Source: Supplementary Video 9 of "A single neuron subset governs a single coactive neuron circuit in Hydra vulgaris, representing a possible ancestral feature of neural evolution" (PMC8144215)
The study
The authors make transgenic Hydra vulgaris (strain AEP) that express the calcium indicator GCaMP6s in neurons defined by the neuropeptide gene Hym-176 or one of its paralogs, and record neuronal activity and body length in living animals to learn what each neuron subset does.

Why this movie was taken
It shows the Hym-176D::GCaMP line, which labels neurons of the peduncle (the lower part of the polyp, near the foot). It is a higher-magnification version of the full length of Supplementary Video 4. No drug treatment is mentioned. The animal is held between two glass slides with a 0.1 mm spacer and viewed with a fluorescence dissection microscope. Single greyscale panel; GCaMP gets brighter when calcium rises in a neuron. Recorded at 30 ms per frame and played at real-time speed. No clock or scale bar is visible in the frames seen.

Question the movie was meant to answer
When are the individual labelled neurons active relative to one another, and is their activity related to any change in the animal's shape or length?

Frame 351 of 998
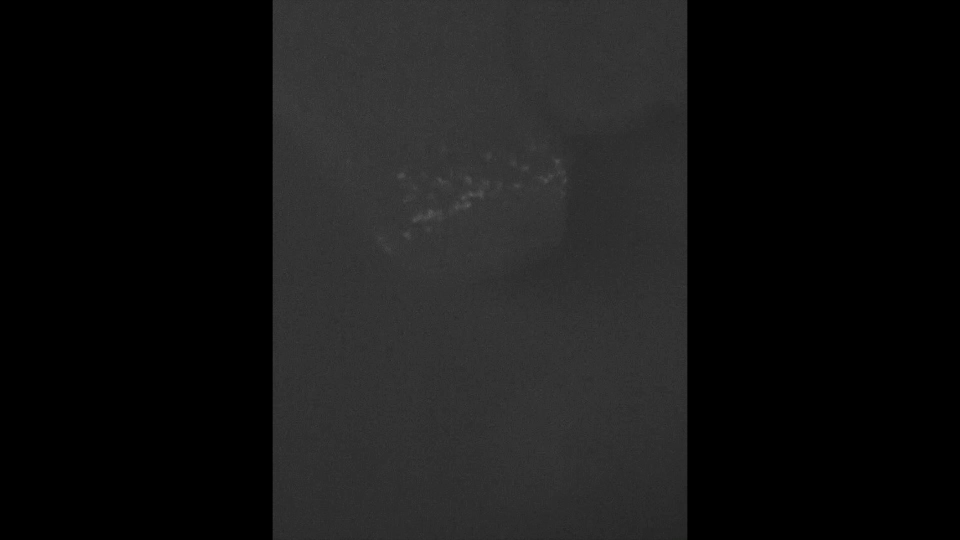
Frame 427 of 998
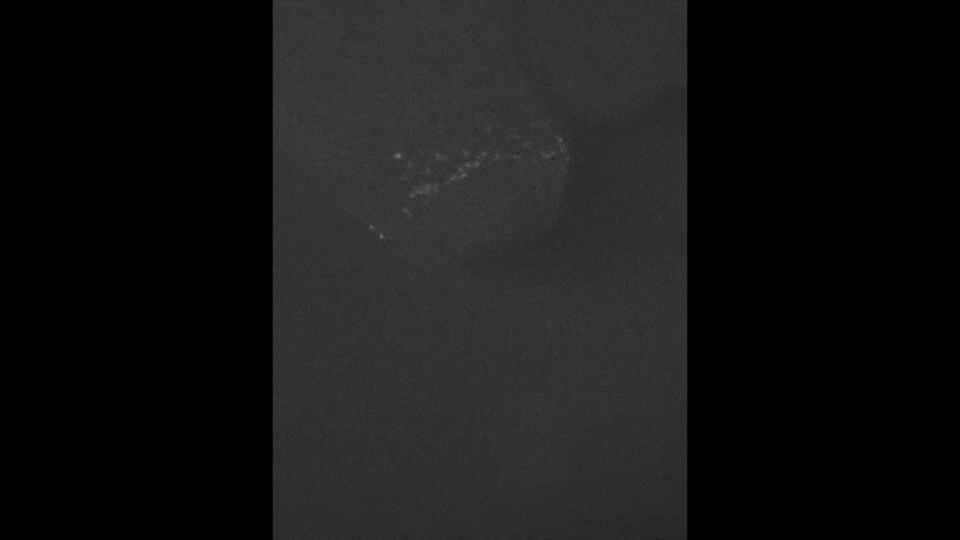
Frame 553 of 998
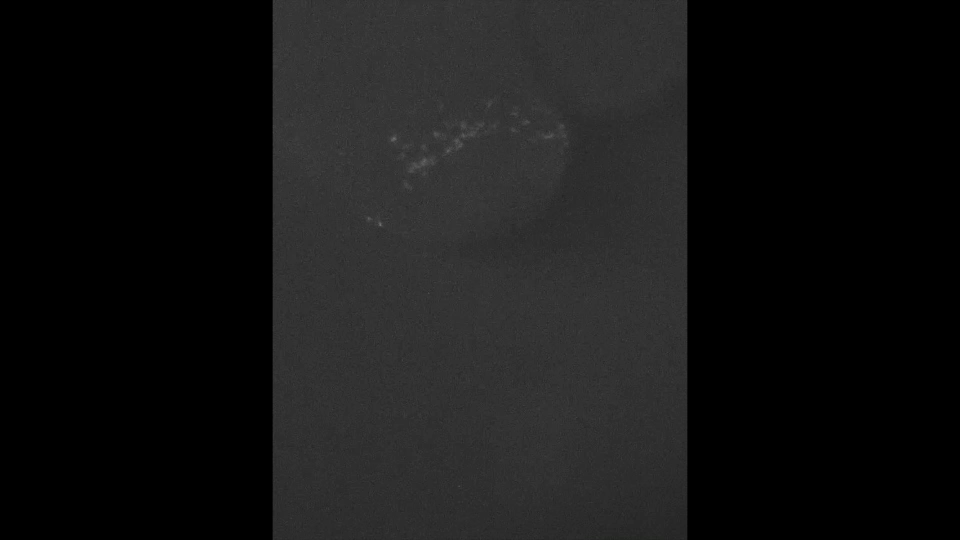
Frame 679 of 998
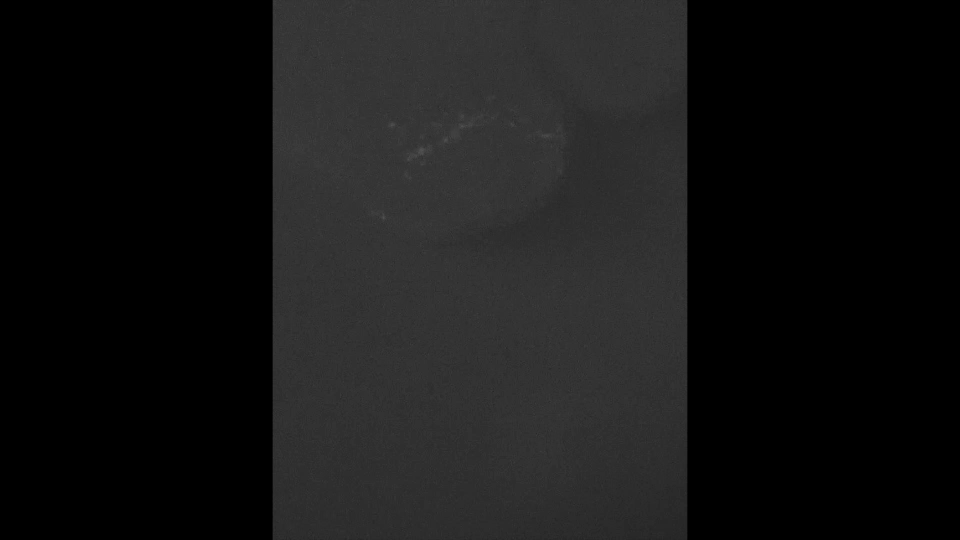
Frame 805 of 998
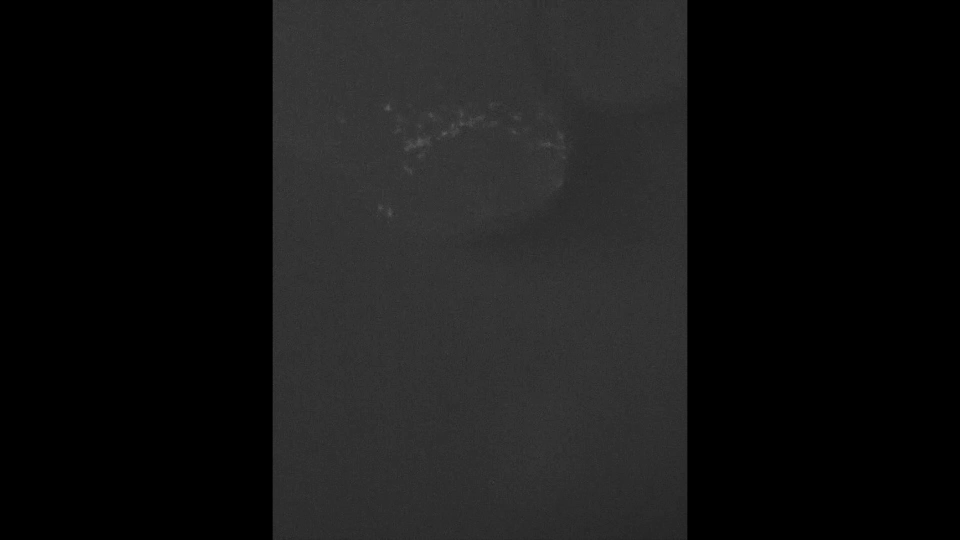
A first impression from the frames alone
The bending row may be a ring of neurons around the foot seen as the freed stalk tips, not one-sided relaxation. Seen: the row is a nearly straight slanted line at frame 295. It begins to bend by about frames 513-541, is clearly arched by 627, and is most arched around 826-883. The side pair appears low at the edge away from the lobe by frame 342. Small labelled points become visible low on the lobe-facing margin later (about 712-826). Together these lie roughly on one open curve around the blank foot. Inference: a collar of neurons around the tube above the basal disc would look like this if the detached foot tipped toward the objective. The bend starts before the 19-21 s that my notes gave for lobe-side lengthening, so part of that 'early re-extension during firing' could be tilt. Real uneven relaxation remains possible and both may occur.

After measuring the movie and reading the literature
Bending neuron row is probably a tilting foot collar
A row of glowing neurons near a Hydra's foot seems to bend into an arch, most likely because the neurons form a collar around the foot and the foot turns its blank sole toward the camera; later lengthening at the left edge is not accounted for by this turning in the models I tried.

The arch is real. In this one animal a ten-cell row goes from nearly straight at frame 295 (arch height 1.4 px) to 21 px at frame 627. Bending is measurable from about frames 330-360, earlier than reported, and its height is level after about 620. The lobe-margin point I followed is clear from about 655-709 and brightens with the row (r=0.65; disc control -0.11), so it is probably a neuron.

The collar reading is the best account, with limits stated first: there is no depth data, the far rim is not seen in this movie, the row by itself fits a hinge slightly better (2.1 v 2.9 px), and the ellipse needs the side pair. For it: one ring with changing aspect fits 13 rim cells at 3.9 px, against 7.3 px for a hinged row. The margin cell, left out, lies 1-11 px from the ellipse in 9 of 9 frames, where a parabola misses by 24-35 px. The strongest support is Video 8, another animal and line with the same ec5 subset: the band goes from flat to arched to bright arcs and spots around the blank disc, with lower-rim signal. The full sequence is seen in 1 of 4 other recordings; arches or ring segments in 2 more; Video 6 shows no clear arch.

The first reader's extension, that tilt may account for early re-extension, is not supported at the left edge: 3 of 3 pairs lengthen by 28-43% from frame 627 to 883, where a tilt-and-roll model gives 4-7%. At the right edge it is undecided: 1 of 2 pairs lengthens clearly, and tilt predicts much of that. None of 6 centre pairs lengthens by more than 8%. The model is loosely determined and fits almost as well without stretch (1.67 v 1.53 px), so this is weak evidence. Arch height is level, but the fitted ring goes on opening (axis ratio about 0.50 to 0.70), so I cannot say that tilting ends. Real bending in depth is an inference that only volume imaging could test.

For the paper, the contraction measure in Fig. 2J is one pair of cells at the left edge, probably my 0-14, whose time course agrees. The plotted recovery describes that edge. I did not test its contraction-onset times.

The anatomy is not new: a peduncle nerve ring is named in PMC8324302, and ec5 neurons were imaged in 3D in PMC11452936. The source does not comment on collar or tilt in the passages and supplements read. This is a modest caution about viewing geometry.

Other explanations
1. One-sided (hinge-like) relaxation alone makes the arch, about 8%. For: a free hinge fits the row alone slightly better (2.1 v 2.9 px), and left-edge lengthening is more consistent (3 of 3 pairs) than right (1 of 2). Against: 7.3 v 3.9 px with side pair and right edge, the margin cell, and S8's near-closed ring. As an addition to tilt, uneven relaxation remains open.
2. Tilt plus true bending in depth, camera-facing side kept short, about 45% as an addition. For: centre pairs do not recover (0 of 6) while 3 of 3 left pairs do. Against: right edge mixed; no depth data; twist not excluded.
3. Flattened patch on one face that buckles, about 5%. Against: labelled signal at both margins, pulse-locked; lower-rim signal in S8.
4. Tracking, focus or display artefact as the whole cause of the arch, about 1%. Against: jackknife, re-track, visible in contrast-stretched frames. Some single pair lengths, mainly with cells 24, 29 and 30, do carry 3-4 px error.

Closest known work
Nearest: PMC8324302 (opened at passages) names a 'peduncle nerve ring' in the foot as a dense ring-like neuron region, citing older anatomy, and puts ec5 in the peduncle above the basal disk. Same: a ring of neurons above the disc. Differs: no oblique view or tilt during a burst in the passages read.
PMC11452936 (opened at passages): ec5 (Hym176C) neurons imaged in 3D with SCAPE, coactive in contractions. Same cells and the method that would settle the shape; differs: regeneration, no arching in the passages read.
PMC8144215 (source, opened).
PMC7452734 (abstract opening only): contraction bursts in mounted Hydra; not opened.
Left as new: only the caution that this view changes during the burst and that the plotted length follows one edge.

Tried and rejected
Row-only comparison does not separate ring from hinge. Rank test: rank 2 leaves 1.3 px, rank 3 leaves 0.72 px, consistent with depth but not proof. Holding out the side pair fails (about 50-60 px). Cylinder models of f627-883 are poorly determined: with variable radius the tilt fit has 1.96 px and gives +5% for 0-14 but +38% for 7-17; allowing axial stretch gives +26% and +25%. My first statement that both edges lengthen equally (+43% and +42%) rested on one pair per side and is withdrawn. S8 sagitta by threshold is unreliable at f148-230 and f985-1123. S8's late fall in Fig. 2G was looked at but not measured. Onset-based time conversion was off by up to 0.6 s at the first matched pulse.

